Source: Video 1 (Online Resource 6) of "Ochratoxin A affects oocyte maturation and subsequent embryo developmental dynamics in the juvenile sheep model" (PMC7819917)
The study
The authors mature oocytes from juvenile sheep ovaries in vitro for 24 h with or without the mycotoxin ochratoxin A (OTA), fertilize them in vitro, and follow fertilization, embryo development and embryo quality.

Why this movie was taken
It is part of the time-lapse monitoring of embryos from oocytes matured in vehicle control medium (1% methanol) or in 10 µmol/L OTA. The file has no caption of its own; the text says Online Resource 6 shows a representative control embryo. No OTA was given to it. Imaging is label-free, greyscale Hoffman modulation optics (PrimoVision system) with brief green LED light; there are no fluorescent markers. One panel, one embryo in culture. The paper's recordings start 6 h after IVF, with an image every 10 min for 8 days of culture; the stretch covered here and the playback interval are not stated, and many frames are repeats. No clock or scale bar is known.

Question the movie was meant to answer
How do the appearance and size of a control embryo change over time in culture, and when?

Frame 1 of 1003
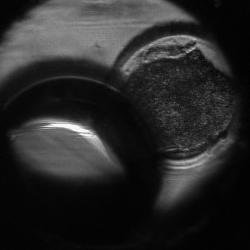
The embryo is a sheep conceptus from a control oocyte, matured in 1% methanol without ochratoxin A and fertilized in vitro. Its zona pellucida, a glycoprotein shell, encloses the cytoplasm and a fluid-filled perivitelline space. Sheep ooplasm is rich in lipid droplets, which probably explains why the mass is so dark and granular and why nuclei are hidden in this label-free view.

In ruminant embryos generally, maternal RNAs and proteins drive the first cleavages, which divide the cytoplasm without growth. The embryonic genome takes over at around the 8- to 16-cell stage in sheep. Blastomeres then compact, and the trophectoderm pumps ions so that water follows and a blastocoel forms, stretching and thinning the zona. The movie therefore sets the normal course against which embryos from OTA-exposed oocytes can be judged.

Here the embryo is a single dense mass inside an intact-looking zona, with no clear cleavage furrow and no blastocoel. That fits an uncleaved zygote, but a tightly compacted morula could look similar, and the start time is unknown. The mass pulls away from the zona on one side, where the space holds irregular pale material, possibly a polar body, fragments or extruded cytoplasm. A neighbouring bubble or droplet hides part of its flank.

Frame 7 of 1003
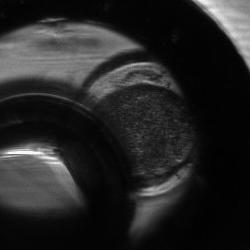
The embryo is rounding up. The angular shoulder of cytoplasm that reached toward the zona beside the pale perivitelline material sinks back first, and the dense mass then settles into a smooth, convex outline. The zona keeps about the same diameter, so the embryo changes shape without clear growth. The whole field also shifts, which is movement of the view.

Tension in the cortical actomyosin layer probably draws the surface smooth, perhaps as the cytoplasm lets go of a local attachment to the zona or to that material. Recovery from handling or an osmotic change on transfer to culture could do the same, and a slight rotation or focus change could exaggerate it. The perivitelline material now forms a tidier arc, still of uncertain identity.

One evenly granular, rounded mass without a furrow fits an uncleaved zygote somewhat better, but does not exclude a compacted morula. Rounding can precede division, though no cleavage is visible yet.

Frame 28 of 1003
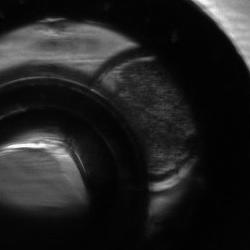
The embryo is probably going through its first cleavage. It stays round and smooth for most of the interval, then changes abruptly near the end. An indentation opens first on the free flank, while the pale arc of perivitelline material at the far end is still there. The cytoplasm then lengthens along one axis and fills most of that space, leaving only a small pocket beside the bubble, and the evenly granular interior turns mottled.

In dividing zygotes generally, the anaphase spindle lengthens and positions an actomyosin ring that pinches the cell in two. The daughters then take up more of the zona's length, which would explain filling without growth. An indentation that comes just before the lengthening fits a furrow whose daughters then spread. The zona shows no clear enlargement, and no blastocoel is visible.

This strengthens the zygote reading over a compacted morula, and the earlier rounding now looks like pre-division rounding. I cannot trace a complete boundary between two blastomeres, and the encroaching bubble hides the opposite flank, so unequal division, fragmentation or a cortical shape change remains possible.

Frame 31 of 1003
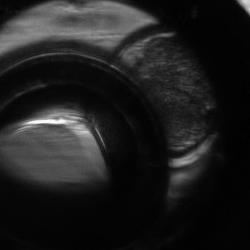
The embryo is holding the shape it took on in the abrupt change of the last interval. The cytoplasm still fills most of the zona, the small perivitelline pocket beside the bubble remains, and the indentation on the free flank has not relaxed. The large displacement carries embryo, bubble and surroundings together, so it is movement of the view. The zona has not measurably enlarged, and no blastocoel has appeared.

The granular interior looks slightly rearranged, with a faint darker line running obliquely inward from near the indentation. It could be the contact between two new blastomeres, where membranes press together after cytokinesis, but lipid granules shifting or a small focus change could produce it too.

A persistent notch fits a completed or continuing first cleavage somewhat better than a brief cortical contraction. The interval is short, though, and may contain repeated images, so two blastomeres remain probable rather than shown.

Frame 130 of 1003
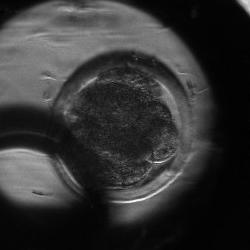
The embryo first shows a two-cell architecture and then begins a burst of further cleavage. For most of the interval the flank notch persists as a small perivitelline pocket, and pale, vacuole-like material stays in the space beside the bubble. The notch then deepens suddenly into a sharp-edged cleft between a larger and a smaller rounded mass. Two blastomeres are now the best reading of the earlier indentation, though the bubble still hides the far side.

That cleft fills within a few frames and the outline turns almost smooth. A new cleft opens elsewhere on the free flank straight afterwards, fluid gaps appear beneath the zona, and at least three unequal lobes surround the dark centre, one of them small with a sharp curved edge. Successive actomyosin rings probably partition the same cytoplasm, and each cell rounds under its own cortical tension. The pale material beside the bubble fades from view during the same change, so a roll of the embryo could have shifted the clefts as well. Some lobes may be anucleate fragments, and I cannot count cells.

The zona shows no clear enlargement and there is no blastocoel, consistent with division without growth. The bubble has moved off much of the embryo, exposing more boundaries, but it does not explain the new cleft on the already visible flank.

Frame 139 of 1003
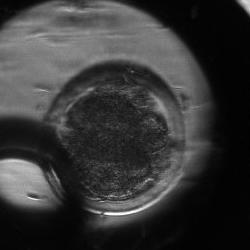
The blastomeres are probably still shifting and rounding against one another after the burst of division. The small sharp-edged lobe on the free flank loses its edge first and blends into the neighbouring granular cytoplasm. The broad mottled lobe on the opposite side of that notch persists. Later a different small, rounded bulge emerges farther along the flank, with a paler zone between it and the mottled lobe.

Cortical tension and cell-cell adhesion could remodel these contacts as cells finish cytokinesis, and a bleb or fragment could also be drawn back in. The embryo's slow drift with its bubble may include a slight roll or focus change, which would bring different cells into view, so I cannot claim that a cell fused or a new one formed.

The vanished edge means the small lobe in the last note should not be counted as a stable blastomere. The zona keeps its diameter and no blastocoel appears, so this is rearrangement without expansion; the dark, uneven mass does not yet show compaction.

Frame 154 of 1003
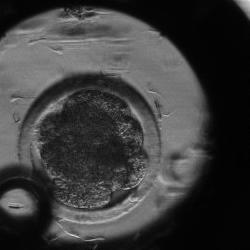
The embryo is now clearly multicellular, a cleavage-stage cluster of rounded blastomeres. Early in the interval its vague outline abruptly gives way to several convex lobes separated by clefts. The view and focus shift at the same jump, so some of these cells may have been present already and only now become sharp. At least four or five lobes are visible around the dark centre, where overlapping lipid-rich cells hide the rest, so the total is probably higher.

The blastomeres then rearrange more slowly. The clefts beside one broad lobe become shallower and its border blends with its neighbour, while a wedge of fluid opens between two lobes on the side away from it. Cortical tension and changing adhesion could do this, as could a roll of the cluster; the mixed pattern is not compaction. The zona keeps nearly the same diameter and there is no blastocoel, so cytoplasm is being partitioned without expansion. A small bead near the zona, possibly a polar body or fragment, becomes less distinct.

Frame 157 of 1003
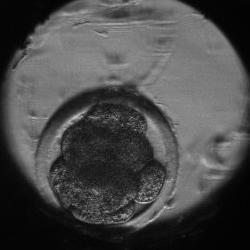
The embryo's blastomeres now stand out as separate rounded cells, either because the cluster rolled or relaxed when the neighbouring bubble vanished, or because cells rounded up around another division. Little changes at first. The view then jumps and the bubble shrinks with the cell arrangement almost unchanged. Once the bubble is gone, deep clefts are present on both flanks, a sharply bounded oval cell bulges beside the wedge of fluid, and fresh perivitelline pockets lie above it. At least five or six lobes surround the dark centre, but hidden cells prevent a stage count.

In dividing blastomeres generally, higher cortical tension rounds each cell and reduces its contact with neighbours, which could make such clefts. The rearrangement coincides with the loss of an object that lay against the embryo's flank, so a mechanical cause is at least as likely, and a new division is not proven.

The zona keeps its diameter and no blastocoel appears, so the embryo has not expanded. The deeper clefts also support the earlier view that border blending was not the start of compaction.

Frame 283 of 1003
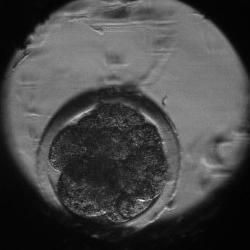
The embryo has probably gone through another round of cleavage, partitioning the cytoplasm into more, smaller blastomeres. At first only the cells around the fluid wedge shift: the sharp oval cell loses its separate outline and the wedge widens. Then the cluster reorganises abruptly. Smaller lobes ring the centre, and cytoplasm spreads into the deep pockets on both upper flanks. A cleft on one flank persists, while small rounded cells or fragments appear in the wedge and gradually fill much of it.

Divisions close together in time would explain the fast step, with daughters then settling into free space under cortical tension and adhesion. The dark centre breaks into patches, perhaps because fewer lipid-rich cells overlap there. A roll of the cluster could contribute, and I still cannot count cells.

The mass covers more area, but the zona keeps nearly the same diameter and no blastocoel is visible, so this is redistribution rather than demonstrated growth. The outline is smoother, yet surviving clefts and distinct lobes argue against full compaction.

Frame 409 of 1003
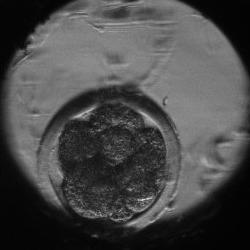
The embryo is keeping its cleavage-stage architecture while its blastomeres round up and separate more clearly. The flank cell that had spread toward the zona draws inward early on, and clefts open on both sides of the uppermost cell. A rounded blastomere also becomes distinct over the formerly dark centre. After that, most cells hold their places and only their borders shift. At least seven lobes are now visible, though hidden cells and possible fragments prevent a true count.

Cortical tension probably outweighs adhesion, so each cell minimises its contact with its neighbours. The central cell could be a new daughter or an existing one brought into view by a slight roll. In sheep embryos generally, the cycle lengthens around genome activation at 8–16 cells; this slow phase could be that pause, but neither transcription nor elapsed time is shown.

The zona keeps its diameter and no blastocoel appears. The renewed clefts show that the smoother outline in the last note was temporary spreading, not the start of lasting compaction.

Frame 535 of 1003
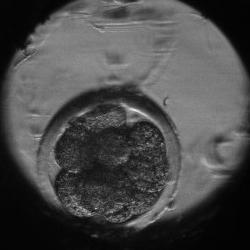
The embryo stays quiet through roughly the first half of the interval, then its blastomeres rearrange in several steps that culminate in an abrupt shift. At first the rounded central cell, the uppermost cell and the flank cells keep their places. Then the lowest cell on one flank rounds outward, the central cell lengthens, and the large dark cell on that flank comes to lie beside a small separate lobe. In the sharpest step the uppermost cell spreads sideways into the fluid pocket on one side, the pocket on its other side widens against a sharp edge, and the cleft above the bulging flank cell deepens. The central cell becomes less distinct.

The quiet first half fits a long interphase, as guessed earlier. Steps close together in time would suit divisions that are no longer fully synchronous. The flank cell with its new small neighbour is the best candidate, but a lobe emerging from behind it would look alike. Local changes in cortical tension and adhesion, or an out-of-plane roll, also remain possible, although the upper cell and the flank cleft do not move as one in-plane rotation would carry them.

The zona keeps its diameter and no blastocoel appears. With clefts deepening in places, the embryo is still uncompacted.

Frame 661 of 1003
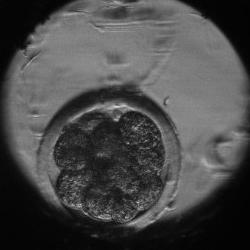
The embryo has probably resumed cleavage, cutting its cytoplasm into smaller blastomeres. Change is gradual at first: the pocket beside the uppermost cell narrows to a wedge, then spreads into a shallow space as that cell draws down from the zona, where a small bead, probably a fragment or polar body, becomes visible. The large central cell stands out again, so its fading in the last note was not evidence that it had divided. Late in the interval an upper flank cell rounds up and a second large, round cell becomes sharp directly below the central one. In the final frames this lower cell gives way to smaller patches and the margin beneath it becomes scalloped, while the upper central cell persists.

A cell that rounds up and then gives way to smaller lobes is what mitotic rounding and cytokinesis would produce, and it makes this the clearest candidate division so far, with neighbours dividing at slightly different times. At least eight lobes are visible, but overlap, a roll or fragmentation leaves the cell number and stage uncertain.

The mass pulls slightly inward while the zona keeps its diameter. The new clefts argue against compaction, and there is no blastocoel.

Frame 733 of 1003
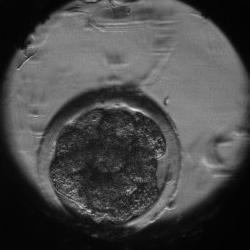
The embryo is becoming a morula-like ball of smaller cells, probably through continued, less synchronous cleavage, and its blastomeres may be starting to press together. The scalloped lower margin first merges into broader lobes, so the small lobes in the last note were not all stable daughters. A small rounded cell then stands out on one flank, and a ring of at least nine lobes forms around the dark centre. Later a lobe on the opposite flank bulges to the zona, and the pocket beneath it fills. Last, the clefts beside the uppermost cell close quickly, while a new pocket opens below a protruding flank cell.

In mammalian embryos generally, E-cadherin adhesion and cortical actomyosin flatten blastomeres together at compaction. The fading borders fit an early attempt, but division, a roll or focus could blur them too, and earlier smoothing reversed. The protruding cell argues against full compaction. The zona keeps its diameter and no blastocoel is visible.

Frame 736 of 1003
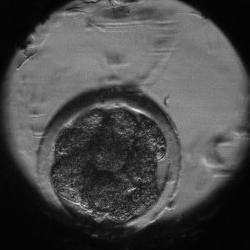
The embryo keeps its morula-like form while the blastomeres within it make small adjustments. Beneath the uppermost zona, a dark boundary sharpens between two paler, granular lobes and persists, yet the outer surface there stays nearly smooth. This could be a cell contact lying beneath a flattened surface, or a daughter border becoming visible after cleavage. Lipid granules moving apart, or a slight roll or focus change, could also produce it, so I cannot claim a new division.

In the centre, a small curved edge fades and leaves a vague pale patch, perhaps an overlying cell with its lipid redistributed. The flank cell still protrudes above its fluid pocket, so adhesion has not drawn every cell into a compact sphere. The returning internal border weakens the last note's suggestion that fading borders marked early compaction. The zona keeps its diameter and no blastocoel is visible, so there is no sign of fluid-driven expansion.

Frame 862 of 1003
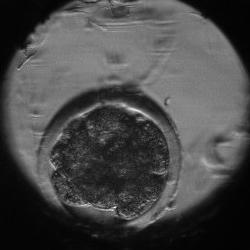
The embryo compacts into a smooth morula, and near the end it probably gathers its first cavity fluid and loses it again. At first cells round up: pockets open on both sides of the uppermost cell, and the protruding flank cell becomes a distinct ball above its fluid pocket. The internal borders then fade, the lower margin flattens and lifts off the zona beside one remaining lobe, and the pocket under the flank cell fills. In mammalian embryos generally, compaction closes clefts and tends to draw the mass off the zona in this way.

Late in the interval a pale crescent opens beneath one flank, bounded outside by a thin darker rim, and that flank bulges to the zona, making the embryo about one-twentieth wider. In mammalian embryos generally, sealed outer cells pump ions inward and water follows, so this is probably an early blastocoel under young trophectoderm, although a flattened lipid-poor cell could look similar. The crescent then narrows and fades, notches reopen on both flanks, and the embryo returns to its former width. Leakage through junctions that do not yet seal well would explain this better than mitotic rounding alone.

The dark border beneath the uppermost zona disappeared early, so it was not a lasting contact. The zona keeps its outer diameter, so any first filling was too small to stretch it.

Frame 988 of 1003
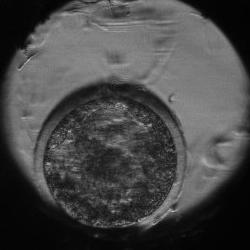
The embryo has become a blastocyst that inflates, collapses and inflates again, each time larger. It begins lobed, with pockets beneath the uppermost zona and a gap along its lower margin. The clefts then close, broad pale areas with curved edges open inside a thin granular rim, and the smooth mass presses on the zona. It collapses abruptly, the notches and the fluid gap under the zona return, and it refills to a greater size. A second sudden collapse is followed by partial refilling, then a third contraction exposes the notches again, and the interval ends with the largest filling yet. The successive peaks are about 6%, 11% and 13% wider than the morula.

In mammalian blastocysts generally, tight junctions seal the trophectoderm, Na⁺/K⁺-ATPase drives ions inward, and water follows (PMC3162003). Slow filling and sudden loss fit a pressurised blastocoel, whereas cleavage or a roll would not make the embryo swell repeatedly. Leakage at immature junctions is the likely release, but contraction of outer cells or cells opening contacts as they divide could do it too.

The zona's outer diameter rises at the peaks and relaxes after collapses, so it is stretched elastically. At the end its wall is clearly thinner. The remaining dark patch may be inner cell mass or overlapping lipid-rich cells. The zona has not visibly opened, so there is no hatching.

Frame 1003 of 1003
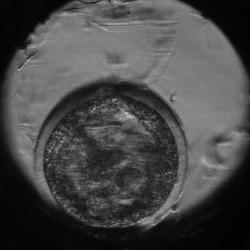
The blastocyst runs through one more cycle of swelling, collapse and refilling. It first goes on growing, to about one-sixth wider than the morula, the largest size in this movie. It then contracts abruptly by roughly one-twelfth in width, opening a fluid crescent beneath the uppermost zona and soon a notch on one upper flank. It refills more gradually almost to its peak width and closes the gap. The zona follows: its outer diameter shrinks by about one-twentieth at the collapse and stretches again during refilling.

In blastocysts of other mammals, such collapses are attributed to fluid leaking through gaps in the stretched trophectoderm, which reseal and let ion-driven water inflow restore the cavity (PMC11247853). The zona's recoil shows that internal pressure had been holding it open. Even collapsed, the embryo stays wider than at the low points of the last interval, so it keeps more of its fluid or has a stretched wall. Broad pale areas return with sharper edges, probably cavity fluid, and the persistent dark core may be inner cell mass, though neither is fully outlined.

The movie ends with the zona stretched but not visibly breached. Across this control's recording, cleavage and rearrangement come first, and clear enlargement only near the end.

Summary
A fertilized sheep egg divides its stored cytoplasm inside the zona, then seals an outer epithelium that pumps in fluid, and here it loses and regains that fluid several times. The control embryo starts as one granular mass and rounds up by frame 7. A probable first cleavage comes at frames 23–25, and a deep cleft between two masses shows near 109. Several lobes follow by about 121, and a clearly multicellular cluster by 143–154. Another burst of cleavage is probable at 205–255. Little then changes from about 320 to 470, until stepwise rearrangement peaks near 519. A rounded cell probably divides near 660. By 733 the embryo is morula-like, with at least nine lobes. It then compacts, and a pale crescent, probably first cavity fluid, appears at 845–857 and is lost by 862. From about 909 the blastocyst repeatedly inflates and collapses, each major peak larger than the last (921, 953, 991), stretching and thinning the zona without visible hatching. Lipid-rich cytoplasm and overlapping cells prevent a cell count.

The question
The movie answers this largely in order and relative size. Appearance: single mass (1), two masses (clear near 109), multicellular cluster (143–283), morula-like (733), compacted morula with a transient pale crescent (about 830–857), then an expanding blastocyst with pale internal areas (from about 909). Size: the zona's outer diameter stays constant through 862, and the embryo reaches about 6%, 11% and 16% wider than the morula at 921, 953 and 991, falling back after each peak. By 991 the zona's outer diameter is about one-tenth larger and its wall about a quarter thinner. "When" is known only by frame number. If each frame were one 10-minute image, first cleavage to the first pale crescent would take about 137 h. Bovine embryos in the same imaging system take about 120 h from first cleavage to blastulation (PMC10414680), so that scale is plausible but unproven, since repeats are possible. Absolute size, exact cell stages and a fully outlined cavity or inner cell mass are not shown, and one embryo gives no comparison with OTA.

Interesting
1. The blastocyst collapses abruptly near 923, 955 and 995, contracts again at 967–971, and grows overall. The last collapse takes about one-twelfth of the width, nearly a quarter of the volume if spherical. Collapse is clear; its cause is not. Junction leakage, trophectoderm contraction or dividing cells are candidates. Repeated collapse is linked to aneuploidy in human blastocysts (PMC11247853), so even a control may not mark an ideal course. Test: fluorescent dextran leakage, myosin inhibition, ouabain to block refilling, and chromosome analysis.

2. The pale crescent at 845–857 vanishes before lasting expansion begins. It may be a first lumen that failed because the epithelium was not yet sealed. Moderate confidence, as a flattened lipid-poor cell could look similar. Test: three-dimensional imaging of tight-junction and membrane markers with a fluid-phase dye.

3. Cell arrangement stays quiet from about 320 to 470, then changes in steps. This could be the lengthened cycle near genome activation. Low confidence, because cell number and timing are unknown. Test: original timestamps, a chromatin reporter, and nascent-RNA labelling with α-amanitin controls.

